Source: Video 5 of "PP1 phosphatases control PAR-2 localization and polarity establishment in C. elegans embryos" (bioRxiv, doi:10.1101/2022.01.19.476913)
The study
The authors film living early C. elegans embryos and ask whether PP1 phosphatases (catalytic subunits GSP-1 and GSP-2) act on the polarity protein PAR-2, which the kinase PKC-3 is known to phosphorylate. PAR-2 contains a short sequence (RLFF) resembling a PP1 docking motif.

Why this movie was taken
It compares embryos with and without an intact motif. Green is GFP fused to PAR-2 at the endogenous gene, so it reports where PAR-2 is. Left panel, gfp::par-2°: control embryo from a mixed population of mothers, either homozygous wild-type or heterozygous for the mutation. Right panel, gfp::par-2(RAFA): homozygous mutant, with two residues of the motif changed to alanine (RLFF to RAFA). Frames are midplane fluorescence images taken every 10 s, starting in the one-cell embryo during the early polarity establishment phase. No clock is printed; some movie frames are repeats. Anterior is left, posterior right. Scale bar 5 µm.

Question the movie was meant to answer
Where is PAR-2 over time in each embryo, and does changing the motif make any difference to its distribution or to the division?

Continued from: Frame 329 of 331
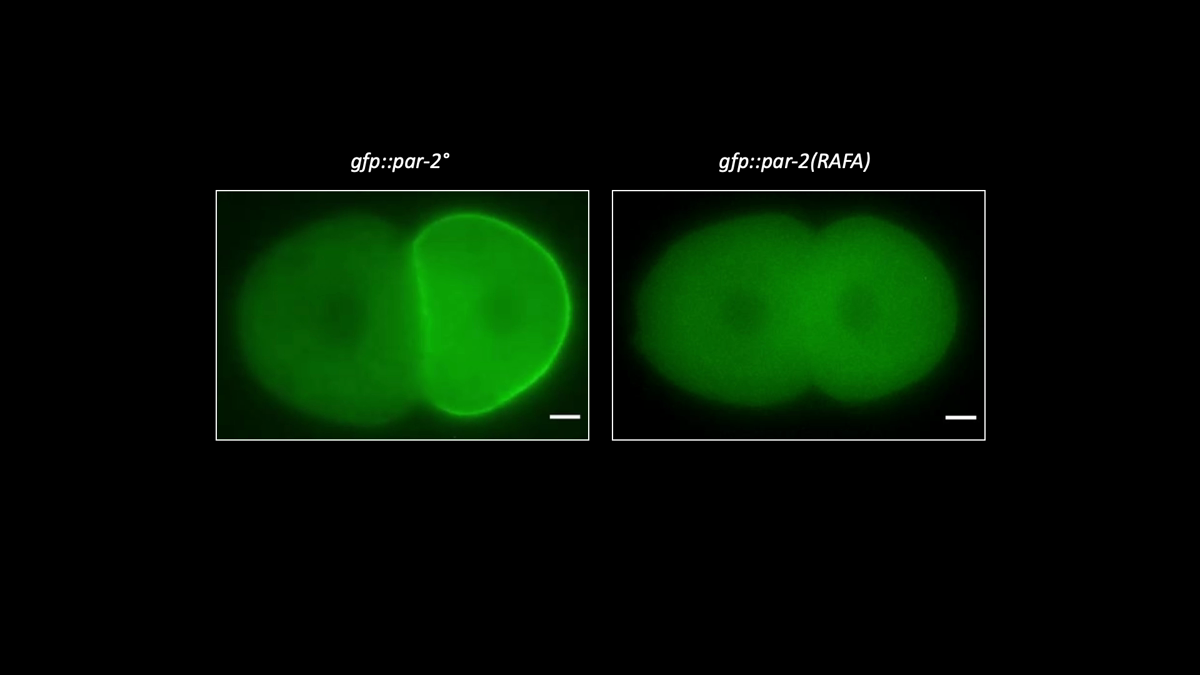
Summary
The C. elegans zygote polarises by confining PAR-2 to its posterior membrane while PKC-3 normally keeps it off the anterior. Times are frame numbers; after the opening repeats, a new image appears about every three frames, so three frames are about 10 s.

In the control, PAR-2 already lines the posterior cortex at frame 1 and strengthens behind a deep pseudocleavage furrow by frames 41–77. It keeps its domain as the furrow relaxes and the pronuclei meet and centre (77–120), and through nuclear envelope permeabilisation, inferred around 135. Cytokinesis starts shortly before 204, and by 247 PAR-2 encloses the smaller P1. It then fades from P1's AB-facing side (254–329) while the outer rim holds, probably as P1 repolarises.

The RAFA zygote also furrows, brings its pronuclei together, enters mitosis (about 30–40 s later) and starts cytokinesis (about a minute later). Each half re-forms a nucleus by 329, so two daughters are likely. Its PAR-2 stays almost wholly cytoplasmic. Only a faint posterior cap forms around pronuclear meeting (about 95–125), fades before the pronuclei lose their outlines, and returns briefly just before furrowing (about 199–208). This is consistent with the motif helping a phosphatase counteract PKC-3.

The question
The movie clearly answers where PAR-2 is in this pair. Control PAR-2 occupies the posterior cortex (1, 77, 162) and then P1's membrane (247, 329). RAFA PAR-2 never forms a normal domain: its cap is only a few percent brighter than the cytoplasm, and neither daughter has a rim. Because robust loading still fails after division, delay is a poor explanation.

The effect on division is answered only partly. The RAFA furrow is later, but its relative position nearly matches the control's (247, 329), and membrane closure is not seen here. In the authors' companion transmitted-light movie (Video 6), another RAFA embryo completes its first division and its two cells then divide together, whereas control AB divides before P1. One embryo per genotype gives no measure of variability. PP1 binding, PAR-2 phosphorylation and PKC-3 are not shown, so the mechanism remains inferred.

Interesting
First, the weak RAFA cap comes and goes (104, 205) and is never seen anteriorly, so a posterior cue still acts but its effect is not locked in. Microtubules can protect PAR-2 from PKC-3 (PMC3785961) and may explain it. Confidence is good for the cap and low for the cause. Test RAFA with PAR-2 that cannot bind microtubules, alongside labelled PAR-6 and tubulin.

Second, the RAFA embryo furrows posterior of its middle without a stable PAR-2 domain (247, 329). LGL-1 is an uncertain rescuer, since it is not recruited to the posterior cortex in par-2 mutants (PMC3785961); trace PAR-2 or ordinary variation might suffice. Confidence is moderate for the offset and low for the cause. Measure AB/P1 size and spindle position in many embryos with labelled membrane.

Third, control P1's cytoplasm is about 1.6 times as bright in PAR-2 as AB's, against about 1.15 in the RAFA daughters (329), a slope the RAFA zygote already had at the start. Cortical PAR-2 may maintain a local cytoplasmic pool. Confidence is moderate, since out-of-focus cortical light contributes; confocal quantification would test this.

Fourth, RAFA PAR-2 is slightly enriched centrally after the pronuclei fade (162), then loses this by 204. It may associate with the spindle region or simply be trapped there. Confidence is low. Image it with labelled tubulin and a free fluorescent protein, and compare FRAP recovery.

